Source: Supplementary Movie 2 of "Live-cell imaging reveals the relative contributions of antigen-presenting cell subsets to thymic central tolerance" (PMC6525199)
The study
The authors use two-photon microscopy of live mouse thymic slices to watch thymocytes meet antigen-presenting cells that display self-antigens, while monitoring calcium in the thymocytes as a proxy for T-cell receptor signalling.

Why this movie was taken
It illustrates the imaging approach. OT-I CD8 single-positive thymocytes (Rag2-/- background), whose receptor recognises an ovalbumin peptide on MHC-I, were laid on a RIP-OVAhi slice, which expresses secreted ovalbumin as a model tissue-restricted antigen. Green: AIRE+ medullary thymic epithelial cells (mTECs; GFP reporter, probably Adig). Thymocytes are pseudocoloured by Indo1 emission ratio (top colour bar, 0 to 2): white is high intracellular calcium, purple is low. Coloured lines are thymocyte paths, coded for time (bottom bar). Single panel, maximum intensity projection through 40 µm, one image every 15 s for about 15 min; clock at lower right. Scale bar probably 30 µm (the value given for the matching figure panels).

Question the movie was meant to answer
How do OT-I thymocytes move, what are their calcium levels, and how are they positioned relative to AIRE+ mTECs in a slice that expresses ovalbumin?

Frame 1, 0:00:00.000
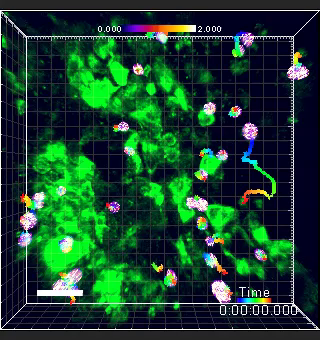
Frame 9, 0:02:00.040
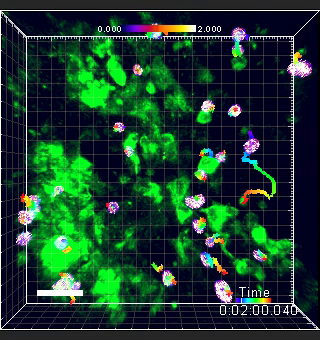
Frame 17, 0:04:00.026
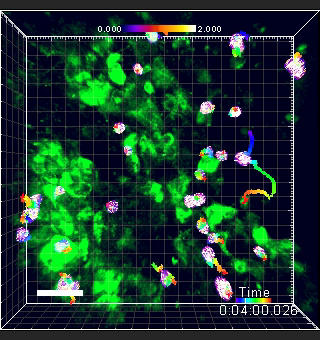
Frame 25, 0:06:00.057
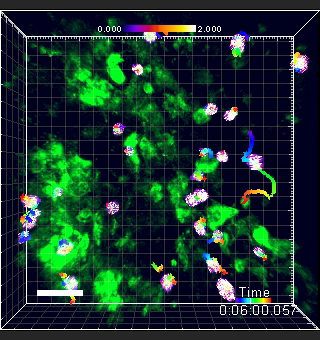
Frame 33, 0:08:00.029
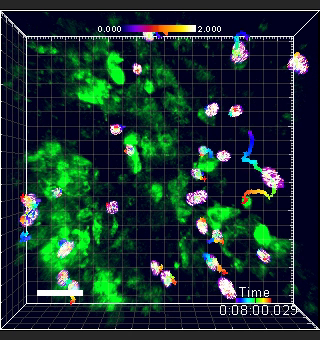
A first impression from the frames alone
A thymocyte keeps crawling for nearly 15 minutes with a mixed-to-high calcium ratio. Frames: the cell covers a long hooked path in bouts while its Indo1 ratio changes from mixed to mostly high after about 3 minutes and never clearly returns to low. Established: strong receptor engagement usually raises calcium and stops thymocytes. Inference: it may integrate short, weak contacts, carry calcium over from an earlier contact, or be less able to convert calcium into a stop. Most neighbours have the same receptor and stay put, so antigen dose or presenting cell could differ.

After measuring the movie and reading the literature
One thymocyte keeps crawling while showing raised calcium
One young T cell crawls for 15 minutes while its calcium colour brightens strongly for about three minutes and then fades part of the way, but it moves at the ordinary published speed for antigen-responding cells, so it need not be a failure to stop.

The cause cannot be tested here: there are no raw Indo1 channels, dendritic cells are unlabelled and receptor blockade was not imaged. What follows concerns one cell and its displayed colour.

Strong self-antigen recognition is expected to raise calcium and stop a thymocyte. This OT-I cell crawls through all 60 frames, about 75 µm after smoothing, in bouts between 1 and 10 µm/min. It is the only mover among the cells I could track in the field, and its neighbours' stillness excludes drift.

The first reader's calcium description is partly right. The white fraction goes from 0.39 to 0.69 for about three minutes, then to about 0.5. So the high phase is a transient. The cell does stay above its starting level, and its fastest bout falls in the decline. Speed and whiteness are otherwise unrelated.

Wild-type slices without ovalbumin cut both ways. Their populations whiten over the same minutes, and 11 of 25 crawling cells swing by at least 0.36, so part of any rise may be imaging drift or antigen-independent. But 0 of 25 reach this cell's plateau. I tested whether its larger drawn size explained that. Shrunk to wild-type size, it goes from 0.17 to 0.73 and settles near 0.46, against a highest wild-type mover mean of 0.42. That went against dismissing it as display drift, and I lowered that rival. The plateau also failed to repeat in 0 of 7 crawling cells of Movie 1.

A real transient is therefore likely; an unusual cell is not shown. Activated OT-I cells in this slice type average 5.6 µm/min, and some approach 20. Some paths are fairly straight. The published average trace also rises and decays, and Fig. 1e displays this very track. Against an ordinary reading, nearly 75% of activated OT-I cells in contact at the start stay attached in these slices, and a separate peptide study found calcium and arrest together. An earlier tissue-restricted-antigen model, as summarised there, had autoreactive thymocytes remaining motile with serial dendritic-cell contacts.

No AIRE+ cell is within 15 µm of the centroid at the sampled frames during the rise. A dendritic cell may have been there, but that is inference. Carry-over, serial weak contacts and poor coupling to arrest remain possible and cannot be separated with one cell. The deciding test is this cell's raw ratio, normalised to same-day wild-type cells, in a dual-reporter slice.

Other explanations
1. Imaging/display drift or antigen-independent calcium as the main cause, about 0.22. For: both WT populations whiten over the same minutes (Movie 4: 0.15 to 0.41 to 0.24; Movie 3: 0.31 to 0.52 to 0.34); 11 of 25 WT movers swing by at least 0.36, individuals to 0.61; authors acknowledge low single-cell Indo1 signal-to-noise. Against: 0 of 25 WT movers reach its plateau; this movie's own population rises only 0.45 to 0.54; at matched size its swing is 0.63, slightly above the largest WT mover swing.
2. Carry-over, serial weak contacts, or poor coupling of calcium to arrest, about 0.10. For: whiteness stays above the start while it crawls; matched-size control strengthens this. Against: one cell, ordinary speed, no contact visible at the rise, no second comparable mover in Movie 1 (0 of 7).
3. Drift, track swap or splice, about 0.03. Against: still neighbours, continuous centroid along the drawn track. The cell is large (about 200 px against a median of 114), so perspective or a doublet is not excluded.

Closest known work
Nearest opened: PMC6525199, the source. Same field and cell; activated OT-I cells that move are plotted. Left as new: only this cell's time course, as a display value.
PMC3660248 (opened): peptide given to slices makes F5 thymocytes raise calcium and arrest together, even at low dose, which goes against a general 'high calcium while crawling'. It summarises a tissue-restricted-antigen study (its ref. 21, not opened by me) where autoreactive thymocytes 'persisted and remained motile' with confined migration and serial DC contacts. Differs: path here is a long hook, and that passage gives no calcium.
PMC6277225 (opened in passages): ERK rather than calcium and thymocyte motility.
PMC4528182 (opened): keyword passages added nothing.
PMC5775504 and PMC6743022 (abstracts only): motile 'kinapse' interactions of mature T cells.

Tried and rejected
Drift; green step at frames 42/43 as cause; cell size within the track as cause; lagged or inverse speed-ratio coupling (none clear); AIRE+ contact at the rise; numeric decoding of the colour bar (saturated, median 1.88 of 2). My first view that drawn size might explain the difference from WT was tested by shrinking the cell and failed: the transient became larger, not smaller. Limits: shrinking imitates but does not reproduce the original rendering; WT tracks are fragmentary and partly covered by path overlays, and some tracks may be pieces of the same cell. One Movie 3 count changed from 44 to 38 tracks after masking the colour bar; its 15 movers did not change.

